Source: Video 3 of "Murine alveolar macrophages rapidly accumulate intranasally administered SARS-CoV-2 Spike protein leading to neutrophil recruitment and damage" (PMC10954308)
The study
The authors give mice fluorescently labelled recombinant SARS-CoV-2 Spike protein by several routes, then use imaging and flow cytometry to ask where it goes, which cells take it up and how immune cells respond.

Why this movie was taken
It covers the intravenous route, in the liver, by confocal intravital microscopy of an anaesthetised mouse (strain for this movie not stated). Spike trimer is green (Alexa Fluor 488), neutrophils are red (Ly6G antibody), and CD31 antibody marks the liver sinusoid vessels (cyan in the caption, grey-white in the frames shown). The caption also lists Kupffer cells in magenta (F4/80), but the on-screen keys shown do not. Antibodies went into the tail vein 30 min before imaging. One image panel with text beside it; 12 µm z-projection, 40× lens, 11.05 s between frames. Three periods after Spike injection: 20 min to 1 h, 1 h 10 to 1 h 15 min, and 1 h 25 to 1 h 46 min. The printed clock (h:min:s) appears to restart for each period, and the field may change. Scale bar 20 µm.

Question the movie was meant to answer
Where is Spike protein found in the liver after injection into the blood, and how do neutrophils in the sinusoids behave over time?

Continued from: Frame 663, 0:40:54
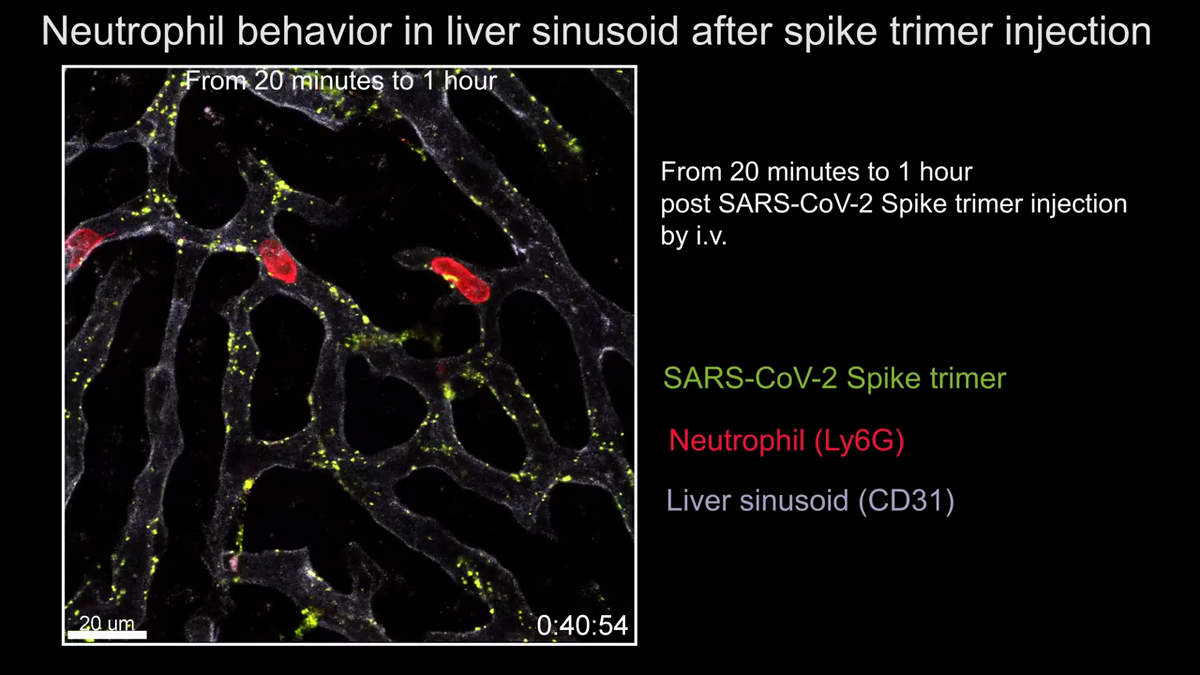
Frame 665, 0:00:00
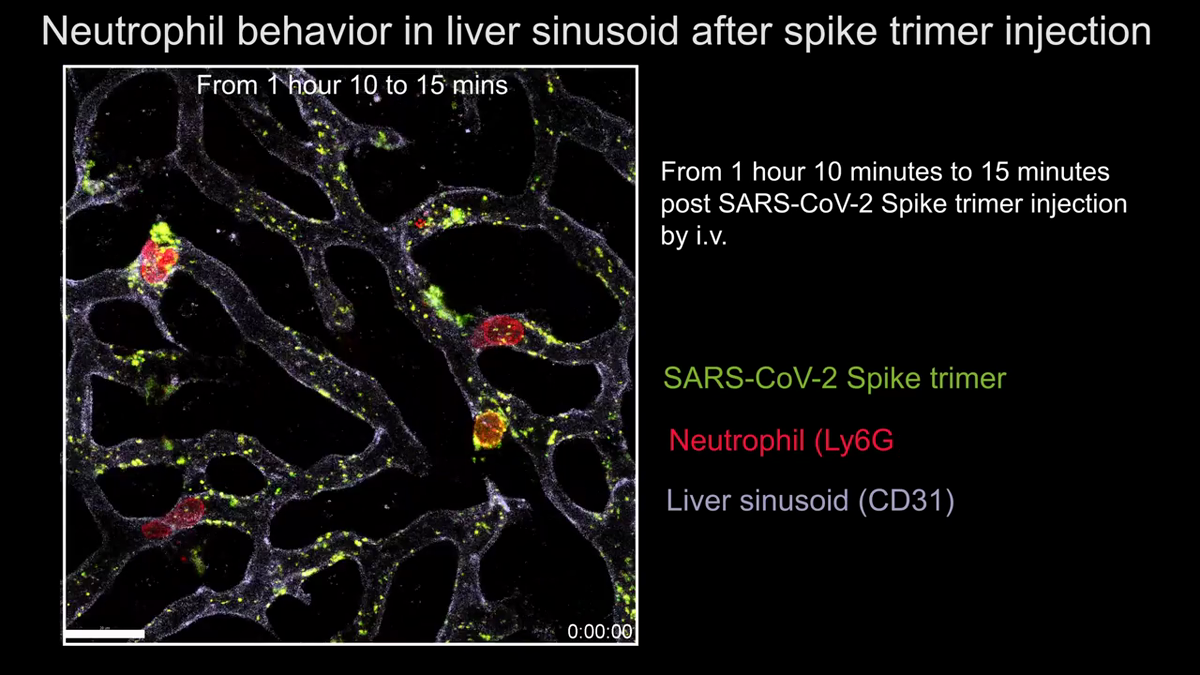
Spike remains in the liver's sinusoids more than an hour after injection, still as wall-associated puncta and larger deposits with little diffuse signal in the lumen. The vessel layout is different, so this is a new field: no neutrophil can be followed across the break, and differences in cell number or Spike load are not changes over time.

Neutrophils here associate more closely with Spike. At the upper-left bend, one cell, or two pressed together, sits against a large deposit with Spike across its Ly6G-positive body. Beside the right-hand sinusoid, a rounded cell carries Spike throughout its outline and at its rim. That is the strongest hint of uptake so far, but surface coating, a Kupffer cell engulfing a neutrophil, or autofluorescence from a dying cell could look the same in projection.

Other neutrophils differ: one lies near an elongated deposit, and a touching pair at lower left carries only a few puncta. Ly6G-positive specks beside another deposit may be neutrophil fragments, possibly inside a macrophage.

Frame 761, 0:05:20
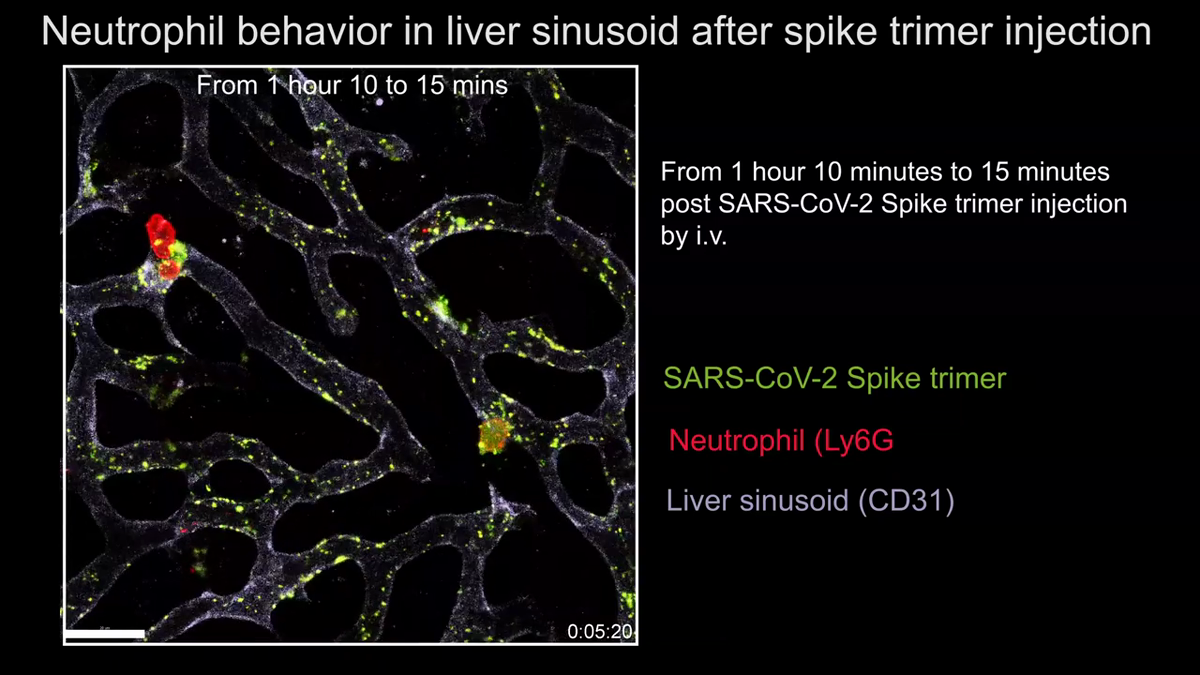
Neutrophils in this field split between passing cells and a few held at Spike-rich sites. The right-hand neutrophil leaves by 0:00:20, as a cell appears about 40 µm away in the upper vessels with a faint Ly6G trail between; it is probably the same cell, carried by flow. There it creeps, speeds up to about 20 µm per minute and is gone by 0:02:00. The lower-left pair leaves within 50 s. In the left-hand vessel, a neutrophil lingers at a branch mouth from 0:01:30 to 0:03:20, stretching and rounding, then jumps about 17 µm in 10 s. That pattern suggests adhesion and probing followed by release.

At the upper-left bend, Ly6G-positive material stays against the deposit throughout. A bright lobe extends beyond the CD31 outline from 0:01:40 and by 0:03:40 is distinct from a rounded, Spike-rimmed body about 5 µm across at the base. This could be two cells separating, one neutrophil squeezing out, or fragmentation; the Spike deposit shifts to its side, perhaps as a Kupffer cell rearranges.

The round Spike-filled cell barely moves, but signal in the Spike channel across its core rises about 1.7-fold while its Ly6G falls slightly and turns granular. Spike elsewhere does not brighten. The cell could be taking up Spike, turning leaky or autofluorescent as it dies, or being digested inside a macrophage. Wall puncta largely persist.

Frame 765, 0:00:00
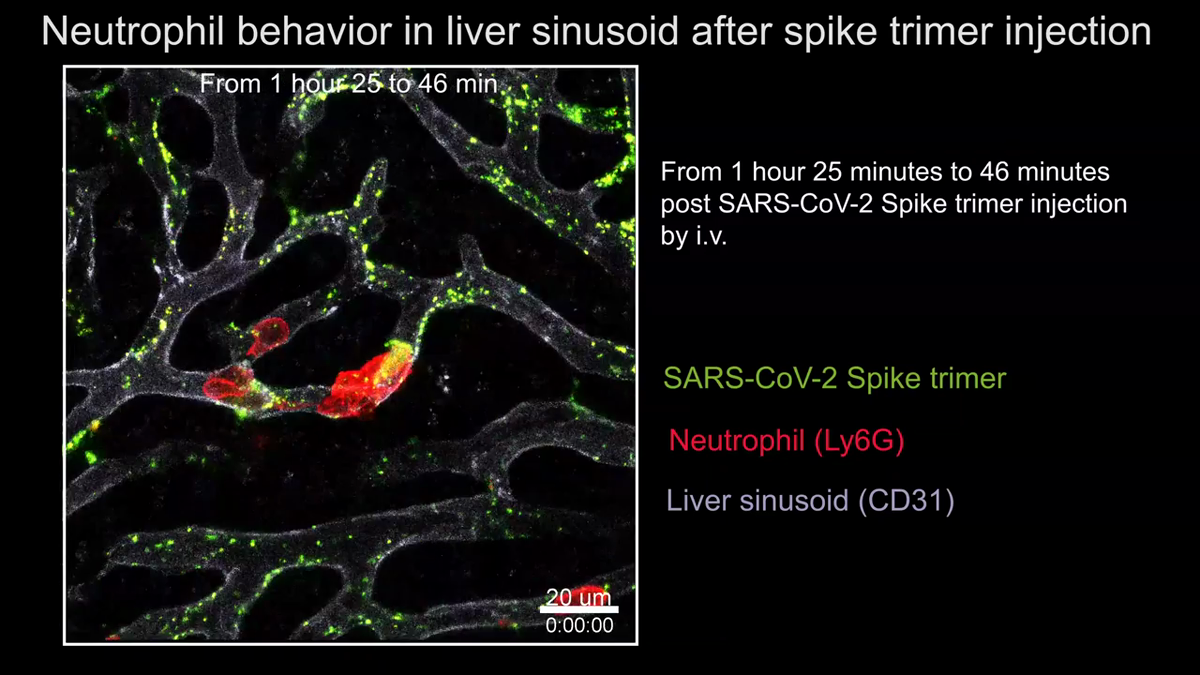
Neutrophils are gathered here in a large aggregate within one curved sinusoid, about 85 min after injection. This is again a new field, so its formation was not seen and the cluster cannot be read as growth from the earlier ones. The Ly6G-bright mass is roughly 30 µm long and spans the channel, too large for one ordinary neutrophil, so several cells are probably packed together. It could impede flow, but no blood tracer tests this.

Spike-rich material caps the upper end and overlaps the mass there. A Kupffer cell holding Spike could anchor the cluster, or neutrophils could have taken Spike up; the projection cannot separate these.

Nearby neutrophils keep distinct Ly6G-lined outlines, one tapering toward the junction and one or two overlapping beside another deposit. A thin Ly6G strand lies between that deposit and the aggregate, possibly a tether or shed membrane. Elsewhere Spike remains in wall-associated puncta, so the endothelium or resident macrophages probably still retain it.

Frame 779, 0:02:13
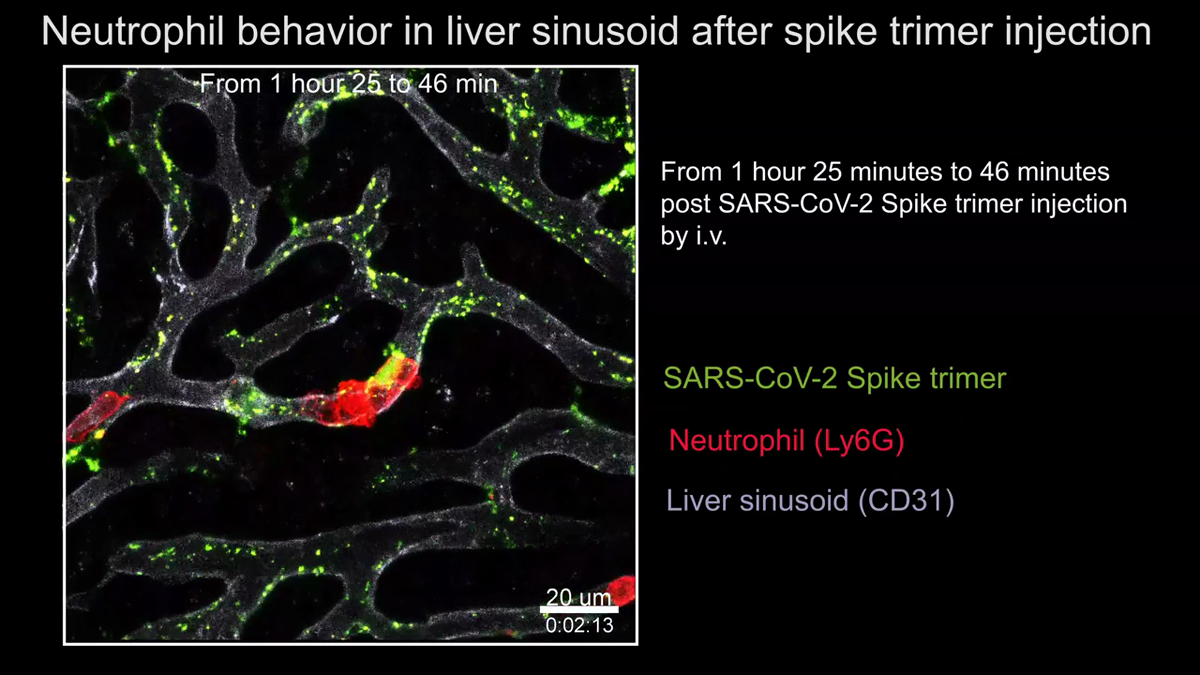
The aggregate stays anchored while single neutrophils clear the vessels around it, so it is a stable adhesive cluster here rather than a passing traffic jam. It is not rigid: by 0:00:27 a Ly6G-lined lobe reaches toward the neighbouring deposit, where I noted a thin strand, and later the bright mass bulges into rounder contours. That strand may therefore have belonged to a cell joining or probing. The Spike-rich cap keeps its place, with Ly6G wrapping its outer side, consistent with neutrophils around a Kupffer cell, though Spike-laden neutrophils remain possible.

The side-branch neutrophil moves about 13 µm in 27 s, rounds up and is gone by 0:01:20. The cells beside the neighbouring deposit leave too; one probably elongates and travels left, then slows near the field edge. Their departure uncovers a Spike-studded body roughly a cell across, with a short process, which strengthens the macrophage reading without F4/80. An elongated neutrophil appears only briefly in the upper-left sinusoid, past wall puncta that stay put.

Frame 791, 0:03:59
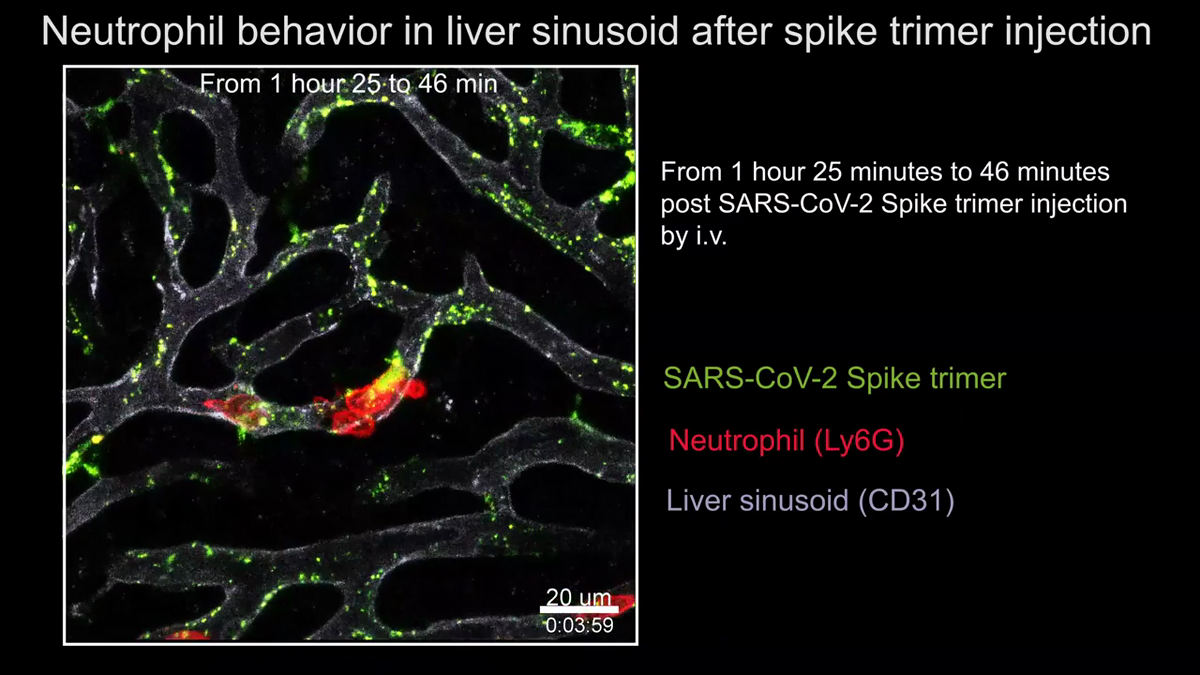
A neutrophil crawls through the left-hand sinusoid to the Spike-studded body beside the aggregate, covering roughly 35 µm in under two minutes. It stretches along the channel by 0:03:06, trails a tapered tail by 0:03:33 and slows as it overlaps that body at 0:03:59. If this is the cell I saw travelling left, it has reversed course, which favours active crawling over passive drift. An attractant from the cluster or adhesion to a Kupffer cell could explain the approach, but the Spike was already in place, so the overlap is not evidence of uptake.

The aggregate stays anchored under its Spike-rich cap while its edges remodel. Its left lobe draws back after 0:03:33. On the opposite side, a rounded Ly6G-lined lobe standing outside the CD31 outline swells from about 3.5 µm at 0:02:39 to 5 µm at 0:03:59. It could be a bleb from a stressed cell, or a neutrophil pushing through the wall. A rounded neutrophil appears just above the cluster at 0:02:39 and is gone by 0:03:06; whether it joined or passed is unknown.

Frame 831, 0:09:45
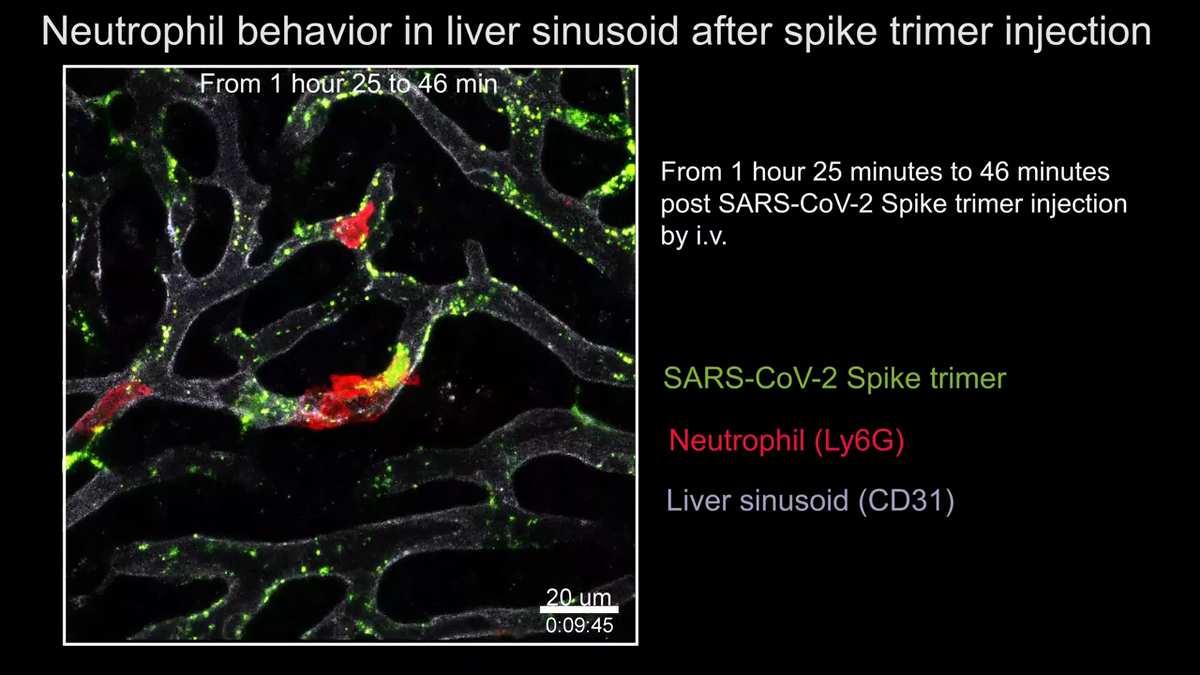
The neutrophil that reached the Spike-studded body touches the cluster's edge but turns away again. By 0:04:52 it has pushed past the body toward the aggregate, and from 0:05:45 it backs off. It then crawls away at about 20 µm per minute on average, and pauses in the left-hand branch from about 0:08:25. The body and its Spike stay behind, so the overlap was mainly contact, and any attraction or adhesion is reversible. Reversal within the same vessel argues for active crawling.

Another neutrophil enters from the upper side branch at 0:04:52 and holds at its junction for over four minutes. It tapers toward the lower vessel, lengthens into the left one, then extends back toward the branch it came from. It is probably testing routes while adherent, with no large Spike deposit needed to hold it.

The aggregate stays anchored beneath its Spike-rich cap. The lobe outside the CD31 outline peaks at about 5 µm at 0:04:26, then dims and is gone by 0:05:45 with no cell seen emerging, which favours a bleb over emigration, though loss of depth is possible. Between 0:06:39 and 0:08:51 a separate Ly6G-lined oval lies along the lower edge, supporting several packed cells, but by 0:09:45 the outlines merge and look ragged, from rearrangement or damage. Other neutrophils pass and leave.

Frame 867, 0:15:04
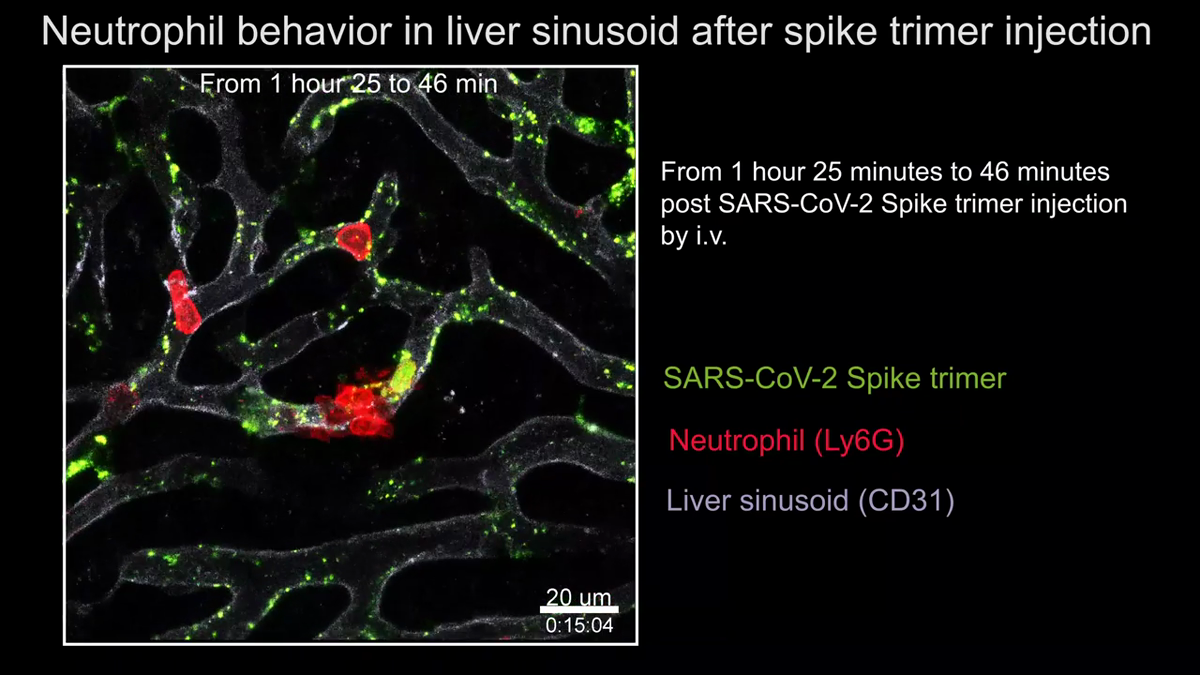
The cluster draws a neutrophil back in: the cell that had turned away and paused in the left-hand branch now returns. It crawls about 20 µm back by 0:10:38 and is stretched thin past the Spike-studded body to the cluster by 0:11:31. By 0:11:57 it is no longer separate. It probably merged, but faint Ly6G beyond the Spike-rich cap at 0:11:57 and 0:12:24 allows that it squeezed past.

The aggregate then compacts into rounded lobes, with a dim, ragged Ly6G fringe outside the CD31 outline by 0:15:04. Packing, shed membrane or dying cells could explain this. The cap stays put and is now more clearly separate from the bright Ly6G mass, favouring a neighbouring Kupffer cell over Spike-filled neutrophils.

The upper-junction neutrophil, held for about ten minutes, extends into the left-hand vessel, then rounds up again without leaving, showing adhesion with active probing. Another emerges at the upper-left junction, pinched at a CD31-bright narrowing, probably deforming to squeeze through.

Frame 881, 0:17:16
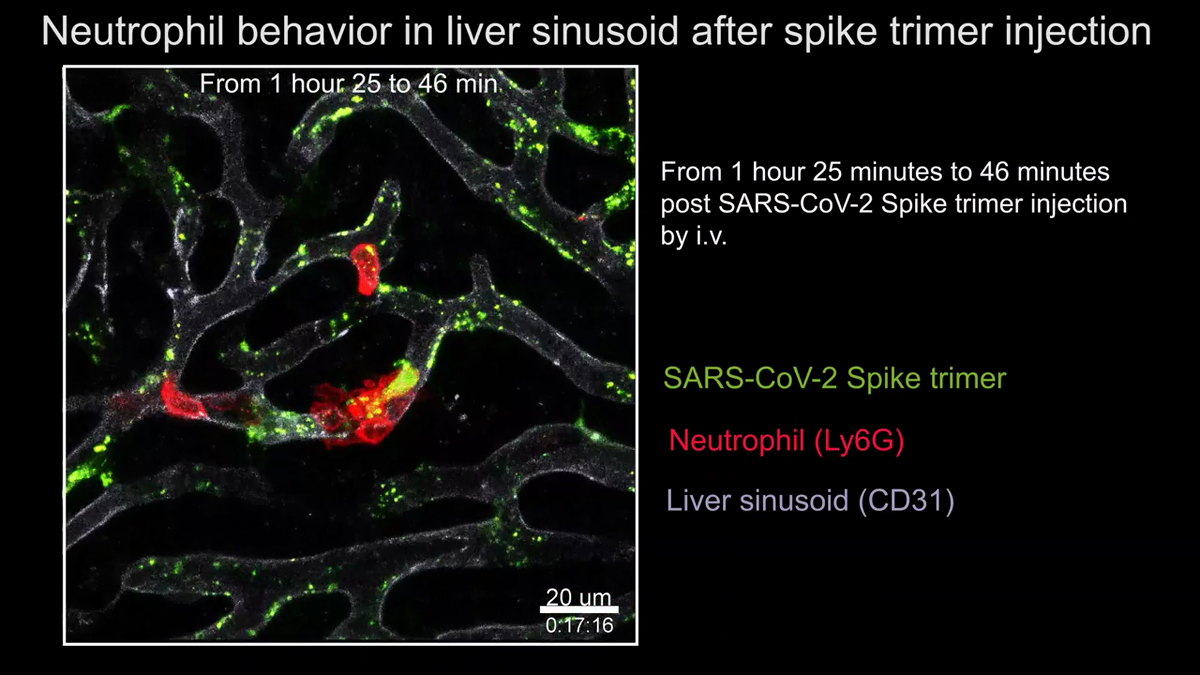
The network keeps sending neutrophils toward the cluster while the cluster itself reshuffles. The cell at the CD31-bright narrowing frees itself and crawls down the left-hand vessel at about 15 µm per minute. It slows at the lower junction by 0:16:23, then bends around the corner into the branch leading to the aggregate. Reshaping at a turn suggests guided crawling, though geometry or flow could also set the route.

A rounded neutrophil appears just above the Spike-rich cap at 0:16:23 and is gone by 0:16:50, so it may have joined or slipped past. A faint Ly6G-positive body shifts to the far side of the Spike-studded body, possibly a cell leaving at another depth.

Separate rounded outlines reappear in the aggregate, supporting several packed cells. Spike now streaks from the cap across the Ly6G mass, so the clear separation I noted was temporary; uptake and overlap remain possible. The upper-junction neutrophil, held for over twelve minutes, pushes a blunt end into the lower passage without letting go.

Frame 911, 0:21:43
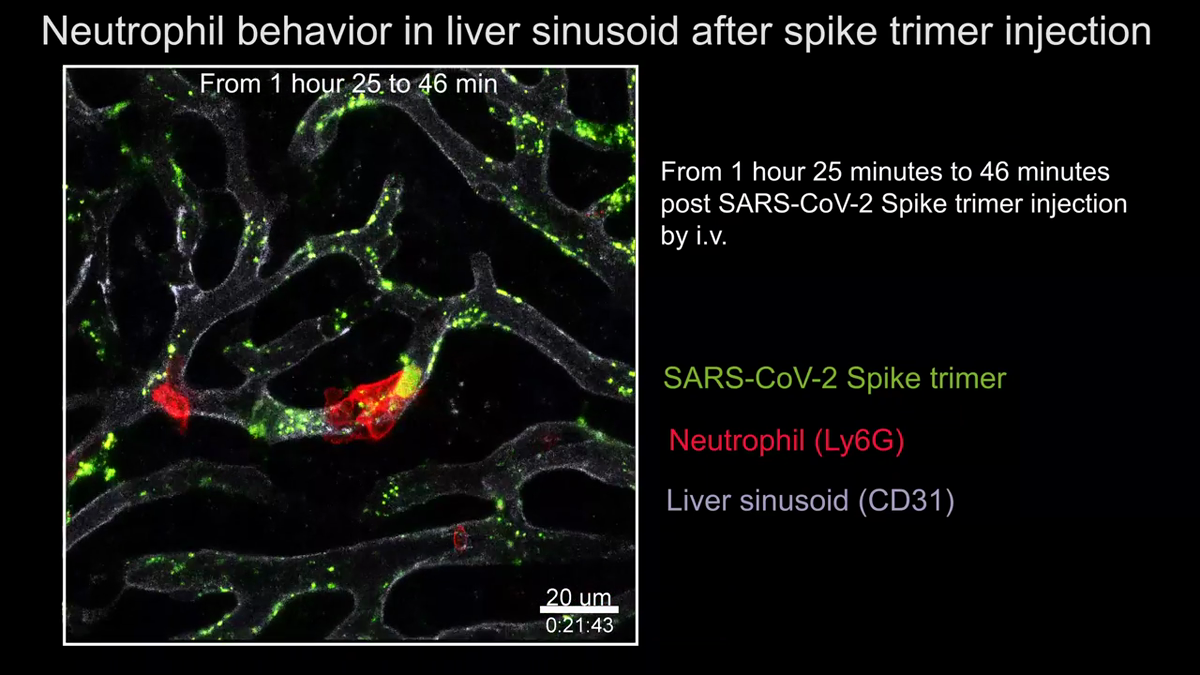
The cluster outlasts the traffic around it: neutrophils let go or stall nearby, while the aggregate stays under its Spike-rich cap for the whole 21 min of this period. The neutrophil at the upper junction finally releases. It slides into the lower passage, leans toward the middle side branch by 0:18:36 and is inside its mouth at 0:19:03. At 0:19:29 a rounded cell stands about 19 µm back to the right, and it is gone 27 s later. If this is the same cell, it reversed and left at about 40 µm per minute; a newcomer passing through is also possible. Either way, a long arrest can still be reversible, by detachment into flow or a move out of depth.

The neutrophil I described as turning toward the aggregate does not go on. It compacts at the corner and holds there for over four minutes, with a dim extension back up its original vessel by 0:21:43, so adhesion or the junction's shape may matter more than attraction.

The aggregate's ragged fringe shrinks, leaving packed Ly6G-lined outlines; shed membrane may have cleared, or cells drawn in. The Spike streak largely retreats to the cap, favouring overlap over uptake, though puncta remain. A Ly6G ring only 3-5 µm across in a lower sinusoid is probably a fragment or a partly imaged cell.

